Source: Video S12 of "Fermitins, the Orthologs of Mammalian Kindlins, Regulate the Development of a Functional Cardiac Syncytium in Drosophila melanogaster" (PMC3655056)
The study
The authors study Fermitin 1 and Fermitin 2 (Fit1, Fit2), the two Drosophila orthologs of the mammalian integrin-binding protein Kindlin-2, in the adult fly heart. They use mutation and RNAi and film the beating heart.

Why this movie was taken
It is one of a set comparing control, Fit1 mutant and Fit2 RNAi genotypes. This fly carries Fit1Δ161, a 1.7 kb deletion in Fit1, without Fit2 RNAi. For these assays, adult females 5-7 days old were opened ventrally in artificial haemolymph to expose the heart, which lines the dorsal cuticle, and body segments A2 and A3 were filmed. There is no fluorescent marker. This is a processed single-panel movie: each greyscale frame was subtracted from the one before it, so dark pixels mark movement since the previous frame and white means no change. The sequence is 10 s long (300 frames, many apparently repeated). For analysis, the authors measured mean pixel intensity in the upper left and lower right quarters. No scale or orientation is given for this movie.

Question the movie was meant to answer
Where and when does the heart of a Fit1 mutant fly move, and how does movement in different regions compare over time?

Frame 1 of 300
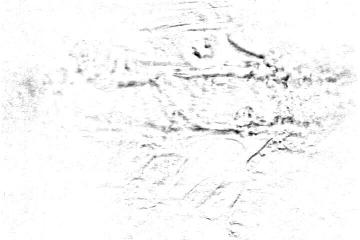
The fly heart is a muscular tube one cell layer thick, built from paired cardiomyocytes whose mostly circular myofibrils squeeze haemolymph along the abdomen. Haemolymph enters through ostia, and alary muscles and extracellular matrix suspend the tube from the dorsal cuticle. The beat is myogenic: excitation arises in the muscle and passes from cell to cell, so neighbouring segments should move nearly together or in a rapid wave. Kindlins help activate integrins and anchor them to the cytoskeleton, and integrin adhesions hold cardiomyocytes to matrix and to one another. The experiment asks whether losing Fit1, with Fit2 not knocked down, disturbs that coordination across A2-A3.

At this moment the heart is in a moving phase of its cycle. Two roughly parallel bands of displacement, probably the opposite walls, are active together along much of the tube, so both sides and several regions are engaged at once. The quiet space between them fits a lumen bounded by moving muscle. Fainter oblique and curved lines outside the walls are probably alary fibres, tracheae or other attached tissue tugged by the beat. Because subtraction marks motion without its direction, this could be contraction or relaxation, and one frame cannot establish rhythm or synchrony.

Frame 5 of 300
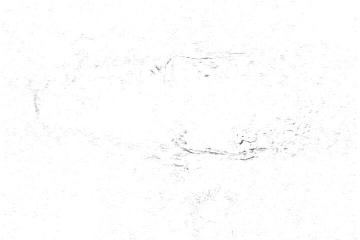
The heart finishes a rapid wall movement and becomes nearly still, probably as relaxation gives way to a filled, resting tube. Over roughly 130 ms, motion spreads strongly through both walls and the attached fibres, then collapses almost everywhere within a frame or two. Over most of the tube's length, the moving wall edges end up farther apart than they began, which favours outward recoil over the squeeze left open earlier. As myofibrils release tension, alary muscles and elastic matrix probably pull the tube open. The oblique strands moving with the walls fit that mechanical coupling, though they may be passively tugged.

The opposite walls start and quieten nearly together, so this mutant retains broad coordination in this movement. Slight activity persists along one wall after its partner has almost stopped; this could be residual settling or uneven visibility, and a single cycle cannot show a lasting asynchrony.

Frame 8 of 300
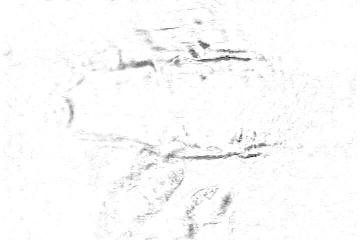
The heart leaves its brief rest and starts a new fast movement, probably the next contraction. After settling for about 70 ms, both walls and the attached tissue move strongly within a single frame (about 33 ms). The curved edge at one end now lights up on its other side; the two traces are the two margins of one rounded tissue mass that shifts with the beat, so they do not show the tube wall closing, and subtraction still hides direction.

During the lull, small oblique patches on the two walls kept moving at roughly the same level along the tube, lasting longer on one side. They may be paired ostia or valve cells shifting as haemolymph settles, but slack tissue would look similar.

The walls' shared onset suggests that excitation still spreads across this Fit1 mutant's heart, with any delay too short to resolve here. Motion is patchy, and one end shows only faint speckle; weak edge contrast could explain that as well as weaker contraction.

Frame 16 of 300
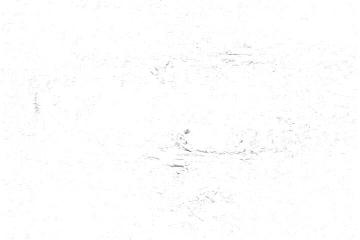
The heart has now completed a full beat: it squeezes, pauses, reopens and comes to rest. The displacement begun at frame 8 peaks within a frame and is much weaker by frame 11, when the faint wall traces lie much closer together; this supports the contraction reading. After that short hold at small diameter, both walls move again, and by frame 15 their traces are nearly as far apart as at the start. The return from one quiet, open state (frame 5) to the next takes about 0.37 s.

During reopening, two oblique lines diverging from opposite sides of the tube stand out. They are the borders of dense tissue masses flanking the heart, probably fat body lobes. The heart drags these neighbours inward in the squeeze and releases them in recoil, by about the same distance each way. The lines look stronger in reopening because the display keeps only brightening, so it favours one direction of a dark border's movement.

Both walls stay broadly coordinated through each phase, and the slight residual motion along one wall looks like settling.

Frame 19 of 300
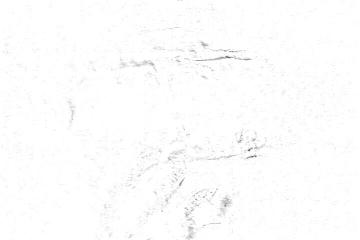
The heart starts its next fast movement after a short rest, most likely another contraction, since it follows the open state. The onset comes about 0.37 s after the last one at frame 8, matching the interval between rests. Two cycles are too few to establish rhythm, but so far the Fit1 mutant's myogenic pacing looks regular.

During the rest, the walls quieten while short oblique structures on opposite sides keep moving at nearly the same level. They did this in the previous rest too, which strengthens the idea of paired ostial lips or valve tissue adjusting as the tube fills, although flow is not visible.

Both walls then become active together, so excitation probably still reaches both sides within the sampling limit. Oblique folds of tissue beside one wall move while the opposite flank is nearly quiet, perhaps through uneven tethering or focus. The rounded tissue mass at the tube's end shifts again at onset, as a neighbour repeatedly pulled by the beat would.

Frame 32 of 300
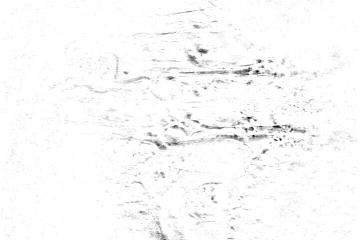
The heart completes a second squeeze in view, reopens for the third time and is well into the next squeeze. The walls move hard at frame 21 and are much quieter and close together by frame 23. They move again in reopening at frame 25, rest wide apart at frame 28, then converge from frame 30. The gap between wall traces is now roughly a third smaller than at frame 19, the best evidence yet that this fast phase is contraction. Onsets near frames 8, 19 and 29-30 give about 2.7-3 beats per second, so pacing stays regular in this Fit1 mutant so far.

The borders of the two flanking tissue masses again show most in reopening, on both sides. They move about as far in the squeeze, but inward, when the brightening-only display catches them poorly. The strong speckle at the tube's far end comes from clustered refractile globules, probably fat, dragged to and fro with the heart. At rest, the presumed ostial lips move for a third time, and one wall again stays slightly active. Both walls still share each phase; perhaps remaining Fit2 helps maintain adhesion, but this movie cannot test that.

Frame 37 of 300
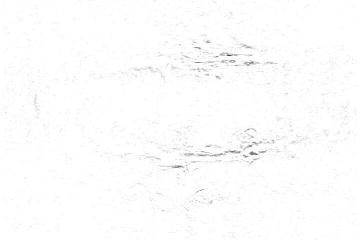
The heart finishes its squeeze, holds briefly and springs back open. Both walls are close together and much quieter at frame 33, move again from frame 34 and keep only thin residual motion by frame 37, with the gap between them nearly doubled. Opening takes about 100 ms, so tension in the cardiomyocytes probably falls quickly and elastic matrix and suspending tissue pull the tube outward. The flanking tissue masses swing back with the walls, as passively dragged neighbours would.

Midway along the tube and in the fat-like globules over one end, motion peaks in the same frame, 35. By about frame 36 both have roughly a quarter of their displacement left. The two regions therefore recoil together within the sampling limit.

Successive holds are about 10-12 frames apart, so this Fit1 mutant still beats near 3 times per second. A small arched structure beside one wall is visible in both hold and rest and shifts outward with that wall. It is the outline of a small rounded body, probably a cell or globule attached there, so it need not belong to a valve.

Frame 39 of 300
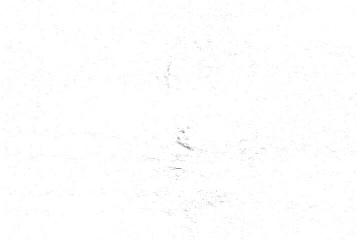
The heart settles into its fourth open rest, with its cardiomyocytes probably relaxed and the tube refilling. One wall is nearly silent by frame 38, while the other keeps a thin line of motion and stops by frame 39. That one-wall lag recurs at rest and lasts only about a frame, so it looks like passive settling rather than a separate beat.

The paired oblique structures midway along the tube keep moving after the walls stop, more strongly on one side. Motion that outlasts the wall's fits ostial lips shifting as fluid enters, though flow is not visible. The arched structure further along fades with its wall, as a small attached body carried passively would.

Rests at about frames 5, 16, 28 and 39 keep this Fit1 mutant's rhythm regular, near 2.6 beats per second.

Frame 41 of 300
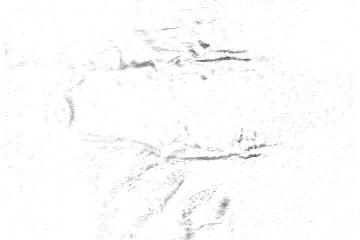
The heart breaks its rest and starts another fast movement, most likely its fourth squeeze in view, since its walls were nearly still and wide apart two frames (about 70 ms) ago. Both walls are now active near that open position, so the cardiomyocytes have probably only begun to shorten. Onsets near frames 8, 19, 29-30 and 40-41 keep this Fit1 mutant at about 2.7 beats per second.

Wall segments at diagonally opposite parts of the tube move in this same frame, so any conduction delay between them is too short to resolve. Motion is stronger midway along the tube than at its ends, where one wall is faint, but weak edge contrast could explain that.

The oblique tissue folds move more on one side, as at frame 19. The asymmetry may therefore recur at contraction onset, perhaps because tissue on that flank is pulled sooner or shows small pulls better.

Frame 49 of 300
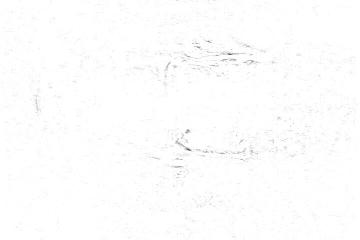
The heart completes its fourth squeeze in view and springs back to rest with the rhythm unchanged. Both walls move hardest at frame 42, are much quieter and much closer together by frame 44, recoil strongly at frame 46 and have almost settled, wide apart, by frame 49. Rests are still about 10-11 frames apart, near 2.7-2.8 beats per second, so this Fit1 mutant's excitation and relaxation repeat steadily.

Tissue beside both walls moves at the squeeze's peak, so the one-sided motion I stressed at frame 41 describes only its first moment. The borders of the two flanking tissue masses look faint in the squeeze and strong in reopening, but the masses travel inward and then back by the same amount. Only their outward return uncovers bright background along a dark border. They are therefore loads the heart drags in both phases, which gives no evidence that they store recoil.

The paired oblique structures again outlast most wall motion, jutting into the lumen at the same level, which strengthens the ostial-lip reading. The arched structure on one wall has faded with the recoil, as passively carried tissue would.

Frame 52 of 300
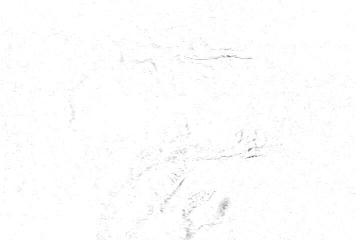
The heart settles into its fifth open rest and then starts another fast movement, most likely its fifth squeeze in view. Both walls are almost still by frame 50, while the presumed ostial lips midway along the tube keep shifting, again more on one side, as soft valve tissue might during filling. By frame 52 both walls are active again, still about as far apart as at rest, so the cardiomyocytes have probably only begun to shorten. This onset comes about 11 frames after the last, which keeps the Fit1 mutant near 2.7 beats per second.

Oblique folds and nearby tissue move strongly beside one wall only, as they did at frames 19 and 41. That recurrence points to a fixed cause, such as uneven tethering or better visibility on that side, rather than chance; active pull by alary muscle is possible but untested here. The arched structure moves again with its wall, as attached tissue would. Any delay between the opposite walls remains unresolved at this sampling.

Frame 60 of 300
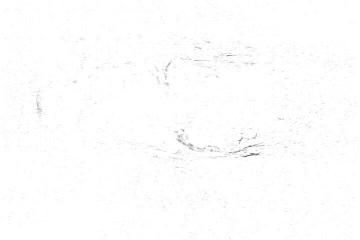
The heart completes its fifth squeeze in view and recoils to an open rest, still on schedule. Both walls move hardest at frames 53-54 and keep closing through frame 55. By frame 56, motion is weak and the gap is roughly half its open width, so the cardiomyocytes are probably passing from shortening to relaxation. Reopening is strong by frame 57, and the walls are wide apart and nearly quiet by frame 60, about 10-11 frames after the previous rest.

The borders of the flanking tissue masses are again clearest in reopening, as the masses swing back outward and uncover brighter background. Motion in the fat-like globules over one end and in the mid-tube walls peaks together at frame 58, and both are nearly home a frame later, so this recoil shows no resolvable lag along the tube.

The presumed ostial lips outlast most wall motion. One curves from its wall into the lumen, as valve tissue attached there would.

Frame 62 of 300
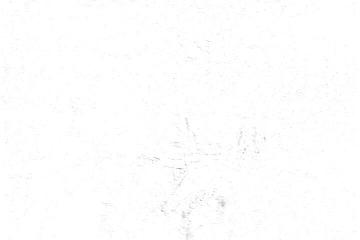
The heart is in its sixth open rest, with its cardiomyocytes probably relaxed and the tube filling. The wall traces fade by frame 61 without moving closer together, and only faint broken lines remain at frame 62, mostly along one wall. The curved strip that I took for an ostial lip fades. In its place a fainter, straighter oblique line reaches further into the lumen at nearly the same level, as a soft lip swinging inward might. No matching line is clear on the opposite wall, so this interval does not support a pair moving together.

Tissue outside that same wall starts to move at frame 62, including an arched patch, while the walls are nearly still. The last contraction began near frame 52, so the next is due about now. This may be the first sign of it, with attached muscle or slack tissue moving visibly before the wall, but wall closure has not yet appeared.

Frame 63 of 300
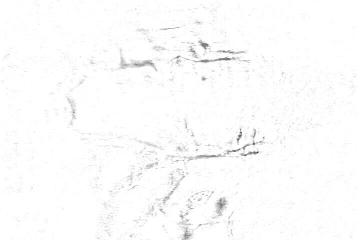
The heart ends its sixth rest and starts another fast movement, most likely its sixth squeeze in view. Both walls become active within one frame (about 33 ms), still near their open separation, so the cardiomyocytes have probably only begun to shorten. This onset comes about 11 frames after the last, so the Fit1 mutant holds near 2.7 beats per second.

The arched patch outside one wall, already moving at frame 62, continues as that wall engages, which supports reading it as an early sign of the beat. The opposite flank was still at its resting level at frame 62 and joins only now, so the early movement was confined to one side. Attached muscle could lead the wall slightly, or slack tissue may simply show small pulls sooner.

Longer oblique folds again move mainly on one side, as at earlier onsets. The faint line in the lumen persists almost unchanged, so it shows no clear further valve swing.

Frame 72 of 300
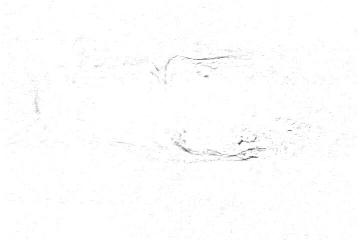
The heart completes its sixth squeeze in view and recoils to an open rest, so this Fit1 mutant still beats near 2.7 times per second. Both walls move hard at frames 64-65 and close to about half their open gap by frame 67. Recoil then jolts the whole tube at frame 69 and has almost died away, with the walls wide apart, by frame 71. The slight rise in motion along one wall at frame 72 moves neither wall appreciably, so it is probably late filling or settling.

One flanking border shows as a faint, broken line during the squeeze and a strong one in recoil. That contrast reflects the direction of travel, because the dense mass behind it moves about as far each way.

At rest, curved edges turn from opposite walls into the lumen at nearly the same level. This restores the support for paired ostial lips that frame 62 lacked, though neither opening nor flow is visible.

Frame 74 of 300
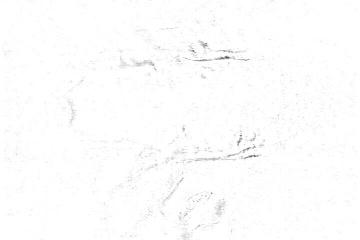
The heart ends its seventh rest and starts another fast movement, most likely its seventh squeeze in view. Both walls fade almost to stillness at frame 73, then become active at frame 74 while still near their open separation, so the cardiomyocytes have probably only begun to shorten. This onset comes about 11 frames after the last, so the Fit1 mutant's pacing holds near 2.7 beats per second.

Wall segments in diagonally opposite regions start in the same frame, so excitation probably crosses this stretch in less than the sampling interval. Tissue just outside both walls moves, but the long oblique fold and arched patch move on one side only, again fitting uneven tethering.

During the lull, a small patch on one presumed ostial lip stays active as its wall quietens, like soft tissue still settling. Both curved lip edges then disappear at onset, which shows only that their motion has changed; it does not show that the valves closed.

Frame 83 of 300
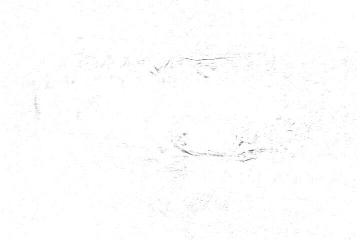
The heart completes its seventh squeeze in view and recoils to an open rest, keeping this Fit1 mutant near 2.7-2.8 beats per second. Both walls move hardest at frames 75-76 and are markedly closer together by frame 77, where motion is weaker, probably as the cardiomyocytes approach full shortening. Reopening is under way at frame 79 and peaks at frame 80. By frame 83 the walls are nearly still and about as far apart as before the squeeze.

Midway along the tube, wall motion is already distinct at frame 79, while the speckle at one end is most conspicuous a frame later. The fat-like globules that make this speckle are nevertheless displaced back as far as the walls at each step. The speckle therefore does not show that this end relaxes late; the two regions recoil together within the sampling limit. The flanking masses swing outward with them.

At rest, small edges slant inward from both walls at nearly the same level, again fitting paired ostial lips settling after the walls.

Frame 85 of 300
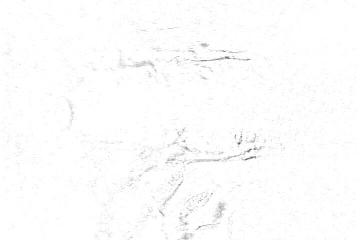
The heart ends its eighth rest and starts another fast movement, most likely its eighth squeeze in view. Both walls fade almost to stillness at frame 84 and are active again by frame 85, still about as far apart as at rest, so the cardiomyocytes have probably only begun to shorten. Eight onsets from frame 8 to frame 85 average 11 frames apart, so this Fit1 mutant holds a steady 2.7 beats per second, with the opposite walls starting in the same frame.

During the lull, an oblique patch on one wall is the strongest motion left, with a fainter slanted edge opposite, as paired ostial lips settling late would look. At onset, the wall bearing the stronger lip gains a second line of motion just outside the one that settled. It lies on the wall's outer dark outline, so this is probably the muscle's outer face being pulled in, whereas settling moved mainly the inner edge.

The oblique fold and arched patch again move on one side only, fitting a fixed asymmetry in tethering or visibility.

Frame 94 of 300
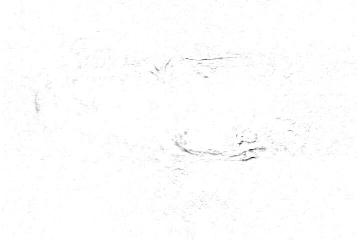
The heart completes its eighth squeeze in view and recoils to an open rest about 10 frames after the last, so this Fit1 mutant stays near 2.7-2.8 beats per second. Both walls move hard at frame 87, and by frames 88-89 they move less, with the gap down to roughly half, probably near full shortening. The border of one flanking tissue mass begins to show at frame 89, and by frame 91 both are strong as the masses swing back outward with the tube. The walls are wide apart and nearly still by frame 93.

At the height of recoil, faint motion also fills the space between the walls. I treated that space as simply lumen, but we probably look through the tube's ventral face, where adult flies carry a layer of longitudinal muscle fibres [PMC10744189]; these would spread apart as the tube widens.

At rest, slanted edges on opposite walls lie at nearly the same level, as paired ostial lips would. The arched structure further along also stays active, so it does not always fade with its wall, as I said at frame 39.

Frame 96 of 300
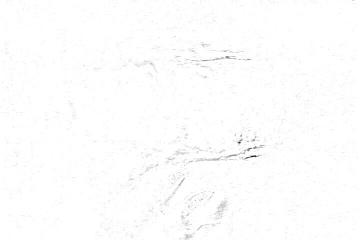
The heart ends its ninth rest and starts another fast movement, most likely its ninth squeeze in view. Both walls fade at frame 95 and become active together at frame 96, still near their open separation, so the cardiomyocytes have probably only begun to shorten. Onsets from frame 8 to frame 96 still average 11 frames apart, so this Fit1 mutant shows no sign so far of drifting or dropping beats.

During the lull, a curved edge turning inward from one wall stays the most active, with a fainter one opposite, again like ostial lips settling late. That wall's late motion stops at its lip, but at onset faint motion continues past it along the tube. Settling is therefore probably local, whereas contraction engages muscle on both sides of the presumed ostium.

A line just outside the settled edge reappears on that wall, as at frame 85, so the wall's outer face repeatedly joins the onset. The oblique fold and outer arched patch again move on one side only.

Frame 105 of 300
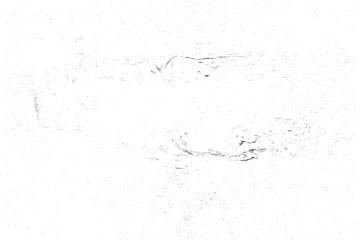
The heart completes its ninth squeeze in view and recoils to an open rest about 10 frames after the last, so this Fit1 mutant keeps near 2.7-2.8 beats per second. Both walls move hardest at frame 98 and are closer together but less active by frame 99, probably near full shortening. Reopening is under way at frame 101, and by frame 105 the walls are wide apart and nearly still.

The borders of the two flanking masses look strongest next to the tube at frame 101 and along more of their length at frame 102. Their outer parts have nevertheless moved back at least as far as the parts beside the tube, so displacement does not visibly spread outward. The masses probably swing back nearly as a whole, following the tube. The fat-like globules over one end peak in the same frame as the mid-tube walls, frame 102, so this recoil gives no sign that one region relaxes late.

At rest, inward-turning edges on opposite walls persist at nearly the same level, again fitting paired ostial lips settling late.

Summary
The fly heart is a muscular tube whose cardiomyocytes generate their own rhythm and pass excitation from cell to cell. Circular myofibrils narrow the tube; elastic matrix and suspending tissue probably reopen it. My notes cover frames 1-105 (about 3.5 s), in which nine contraction onsets fall near frames 8, 19, 30, 41, 52, 63, 74, 85 and 96. The same rhythm fills the remaining 6.5 s: 27 squeezes in all, about 10.9 frames apart (10.2-11.6; 0.36 s, 2.8 beats per second), with no dropped beat.

Each cycle repeats the same sequence: rapid squeezing, a brief quieter phase with the wall gap roughly halved, recoil over about 100 ms, and a short open rest. The unsubtracted film of this same heart (Video S11) confirms this order. The heart drags flanking tissue masses and fat-like globules inward in the squeeze and releases them in recoil, and ostial lips settle last. Fit2, not knocked down here, may help keep this Fit1 mutant's heart coupled; this movie alone cannot test that.

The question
This movie answers it well for one fly. Motion concentrates in the opposite walls and in tissue attached to them. It comes in two bursts per cycle, squeezing and recoil, separated by quieter phases. The diagonally opposite quarters the authors compared rise and fall together within one sampling interval (33 ms) throughout the 10 s, with a correlation of 0.92. The same comparison gives 0.85 in the control movement movie (S10, about 2.1 beats per second) and 0.26 in a Fit1 mutant with Fit2 RNAi in the heart (S16), where the quarters often move separately. So Fit1 loss alone leaves this heart synchronous, and the loss of synchrony appears when Fit2 is reduced as well, though each movie shows a single fly. Only brightening is displayed, so the strength of a moving edge depends on its direction and is no measure of how far tissue moves.

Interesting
1. At contraction onset, folds of tissue beside one wall move before the opposite flank (frames 52, 62, 74). This flank may be attached to muscle that shortens first, or slack tissue may show small pulls sooner. Confidence is good for the pattern and low for the cause. Label alary muscle, tracheae and matrix, and film at high speed.

2. One end of the tube may lead each beat. In the unsubtracted film, the upper wall at the end away from the globules reaches half closure about 8 ms before mid-tube, averaged over 27 beats; the opposite wall is less consistent. A travelling wave of excitation would do this, but uneven contrast could bias it. Confidence is low to moderate. Combine high-speed raw imaging with calcium imaging along the tube, and compare controls.

3. Inward-turning lips at nearly the same level on opposite walls outlast most wall motion (72, 83, 105). The unsubtracted film shows a funnel-shaped notch in one wall and a movable flap opposite, as a pair of ostia would look. Confidence is high for ostia and low for valve function. Label ostial cells and track beads in the haemolymph.

